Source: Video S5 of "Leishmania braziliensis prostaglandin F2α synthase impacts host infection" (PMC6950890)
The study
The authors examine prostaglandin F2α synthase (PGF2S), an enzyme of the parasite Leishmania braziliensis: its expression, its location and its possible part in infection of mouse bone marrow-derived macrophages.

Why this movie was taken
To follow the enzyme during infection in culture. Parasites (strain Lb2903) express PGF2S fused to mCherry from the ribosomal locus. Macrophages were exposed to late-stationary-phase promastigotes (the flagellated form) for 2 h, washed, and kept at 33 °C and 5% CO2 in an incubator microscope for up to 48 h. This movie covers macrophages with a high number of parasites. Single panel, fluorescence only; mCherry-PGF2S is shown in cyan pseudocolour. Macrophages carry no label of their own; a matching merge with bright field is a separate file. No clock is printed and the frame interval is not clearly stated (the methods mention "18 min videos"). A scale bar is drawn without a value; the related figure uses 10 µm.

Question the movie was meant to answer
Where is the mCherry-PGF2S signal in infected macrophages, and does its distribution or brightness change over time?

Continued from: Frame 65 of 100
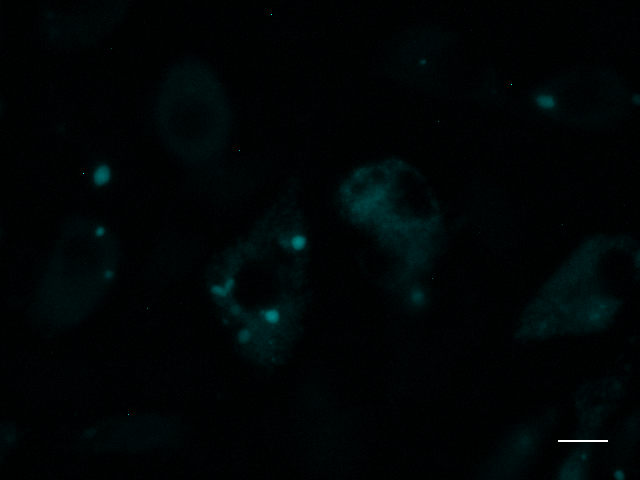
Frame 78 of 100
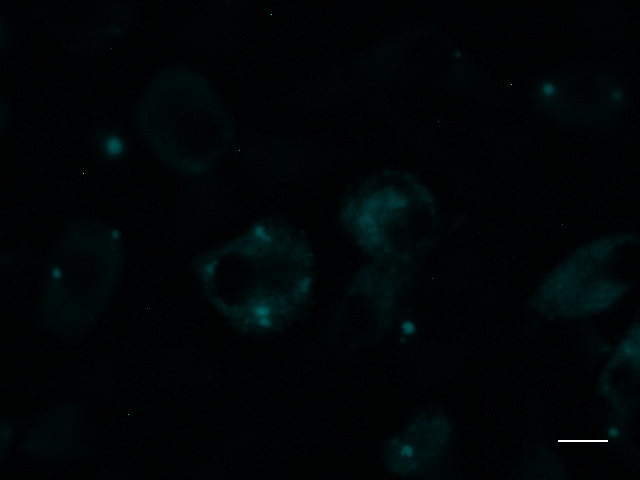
The arch macrophage rounds up and draws away from its attached neighbour, which shows its own dark nucleus and is joined to it only by a faint narrow contact. The two differ strongly in mCherry signal: it is bright and grainy around the arch host's nucleus, but weak and even in the neighbour, as in hosts with few parasites. This makes autofluorescence alone a poorer explanation for the grainy signal and favours mCherry from broken-down parasites in vesicles, though enzyme in cytoplasm remains possible. The spot near the neighbour's tip now sits well outside its edge, within a vacuole-filled macrophage beside it.

The ring macrophage contracts from elongated to nearly round, about 22 µm wide (if the bar is 10 µm), and its parasites spread along the periphery. The V-shaped pair separates, so it was probably two neighbouring parasites. The largest round bodies dim and become irregular, through tilt, defocus or damage, while fine grain spreads over more of the cytoplasm. Compact bodies persist elsewhere, fitting amastigotes.

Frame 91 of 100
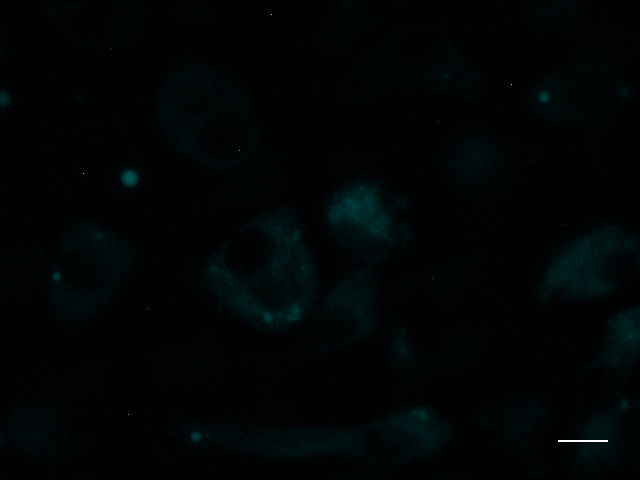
The arch macrophage has pulled clear of its weakly glowing neighbour: the faint contact gives way to a dark gap. It draws into a compact, ragged mass as grainy mCherry signal covers part of its nucleus. Contraction or tilt is likely; early host damage is a guess.

In the ring macrophage, the larger bodies give way to round ones about 2 µm across (if the bar is 10 µm), clustered along one rim, while fine grain fills the cytoplasm around the nucleus. The small bodies fit amastigotes, but few stay distinct, through digestion or defocus. An isolated round parasite keeps its brightness and the ring host's grain does not dim, so bleaching cannot explain the loss of bright bodies.

Another macrophage stretches over about six frames to about 50 µm, with a parasite at its thin end and a small pair near the other. The host's elongation probably separates its vacuoles. mCherry-PGF2S stays brightest in compact bodies, without clear host-wide brightening outside the crowded hosts.

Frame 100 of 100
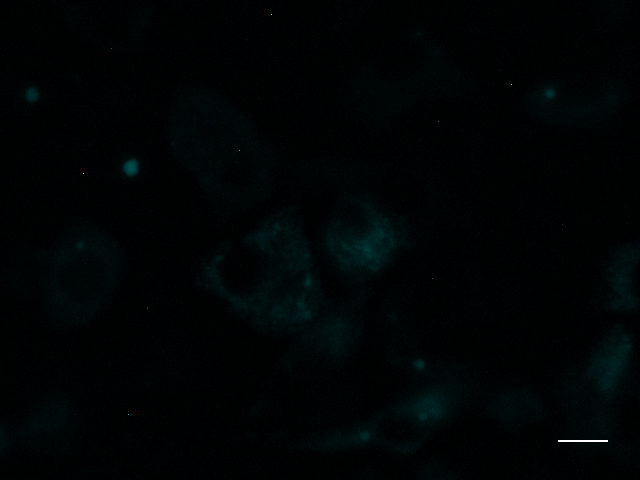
The stretched macrophage retracts its long process and brings its vacuoles back together. The parasite at its thin end is pulled about 26 µm inward (if the bar is 10 µm) over the first three frames, then creeps on, ending about 13 µm from the pair. This supports host shape, rather than parasite movement, setting their spacing.

The arch macrophage shows its nucleus clearly again as its grainy mCherry signal thins on one side, so my host-damage guess loses support; rotation or tilt probably hid the nucleus.

In the ring macrophage, compact bodies regroup along the rim, briefly resolve into a row, then shift up one flank and dim. Digestion is plausible; several hosts also dim together in the last frames, so defocus or some bleaching adds to it, while an isolated round parasite stays bright. Another host loses one of its two spots, with the same ambiguity.

mCherry-PGF2S thus ends brightest in compact, amastigote-like bodies and as dimmer grain in the crowded hosts. No host-wide rise demonstrates export, and the grain could be parasite remnants.

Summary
Macrophages hold *L. braziliensis* in crowded groups, carry them as they reshape, and apparently lose many of them. No clock is printed, so times are frame numbers; each step would be roughly half an hour if the movie spans 48 h, or 18 min if the methods' figure is the interval. In frames 1–15, many parasites are spindle-shaped and flagellated, filled with mCherry-PGF2S and arranged around dark spaces that the matching bright-field movie shows to be host nuclei.

The arch host changes first. Faint grain appears between its parasites and nucleus by frame 18, its spindles become irregular pieces by frame 26, and it stays grainy to the end. A right-edge host follows (frames 38–65). The ring host keeps a spotted parasite and flagella through frame 38, then its bodies shrink to compact forms (frames 52–91) and by frame 97 almost only grain remains. This fits digestion, with mCherry, which keeps its fluorescence in lysosomes (PMC3931630), lingering in vesicles. Elsewhere, compact amastigote-like bodies persist to the end. Conversion is therefore plausible but uneven.

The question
The movie answers partly. mCherry-PGF2S is strongest inside parasites, spread through the body with brighter spots and signal-poor compartments (frames 1, 11). In crowded hosts it shifts from discrete parasites to grain around nuclei. The bright area in the ring host falls from about 108 µm² at frame 11 to 1 µm² at frame 97 (if the bar is 10 µm), while its grain holds steady or rises slightly. An isolated round parasite keeps similar brightness from frame 60 to 100, so bleaching is not the main cause, but lost bodies are not evidence of lower expression either.

Autofluorescence explains the grain poorly: apparently parasite-free macrophages stay close to background (frame 18), while infected hosts glow several times more. Parasites carrying mCherry alone also give some macrophages a faint cytoplasmic glow, so grain is not proof of PGF2S export. Parasite remnants in vesicles, or protein in host cytoplasm, remain open. Dark nuclei argue against small, freely diffusing mCherry fragments, though this is an inference. An equally crowded mCherry-only infection is needed.

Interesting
1. The most crowded macrophages turn grainy while compact parasites persist elsewhere (frames 18–100). Heavy loads might trigger stronger killing, or dying parasites might gather in those hosts. Confidence is moderate for the contrast, low for the cause with only about three cells. Test with a parasite viability dye, LAMP1 labelling and counts across many hosts.

2. Flagella still curve along the nucleus of the ring host at frames 26–38. Slow flagellar shortening could let parasites push on the vacuole or host membrane. Confidence is moderate that flagella persist, low that they act mechanically. Test with flagellar and vacuole-membrane markers, comparing motility mutants.

3. Parasites show mCherry-PGF2S spots and signal-poor compartments (frames 1, 11, 26). Prostaglandin synthases are reported in Leishmania lipid bodies (PMC9991015), but parasites with mCherry alone also show spots, so the tag or its breakdown may make them. I am fairly sure of the pattern but not of the identities. Test by co-imaging with lipid-body, lysosome and DNA markers, and antibody to native enzyme.

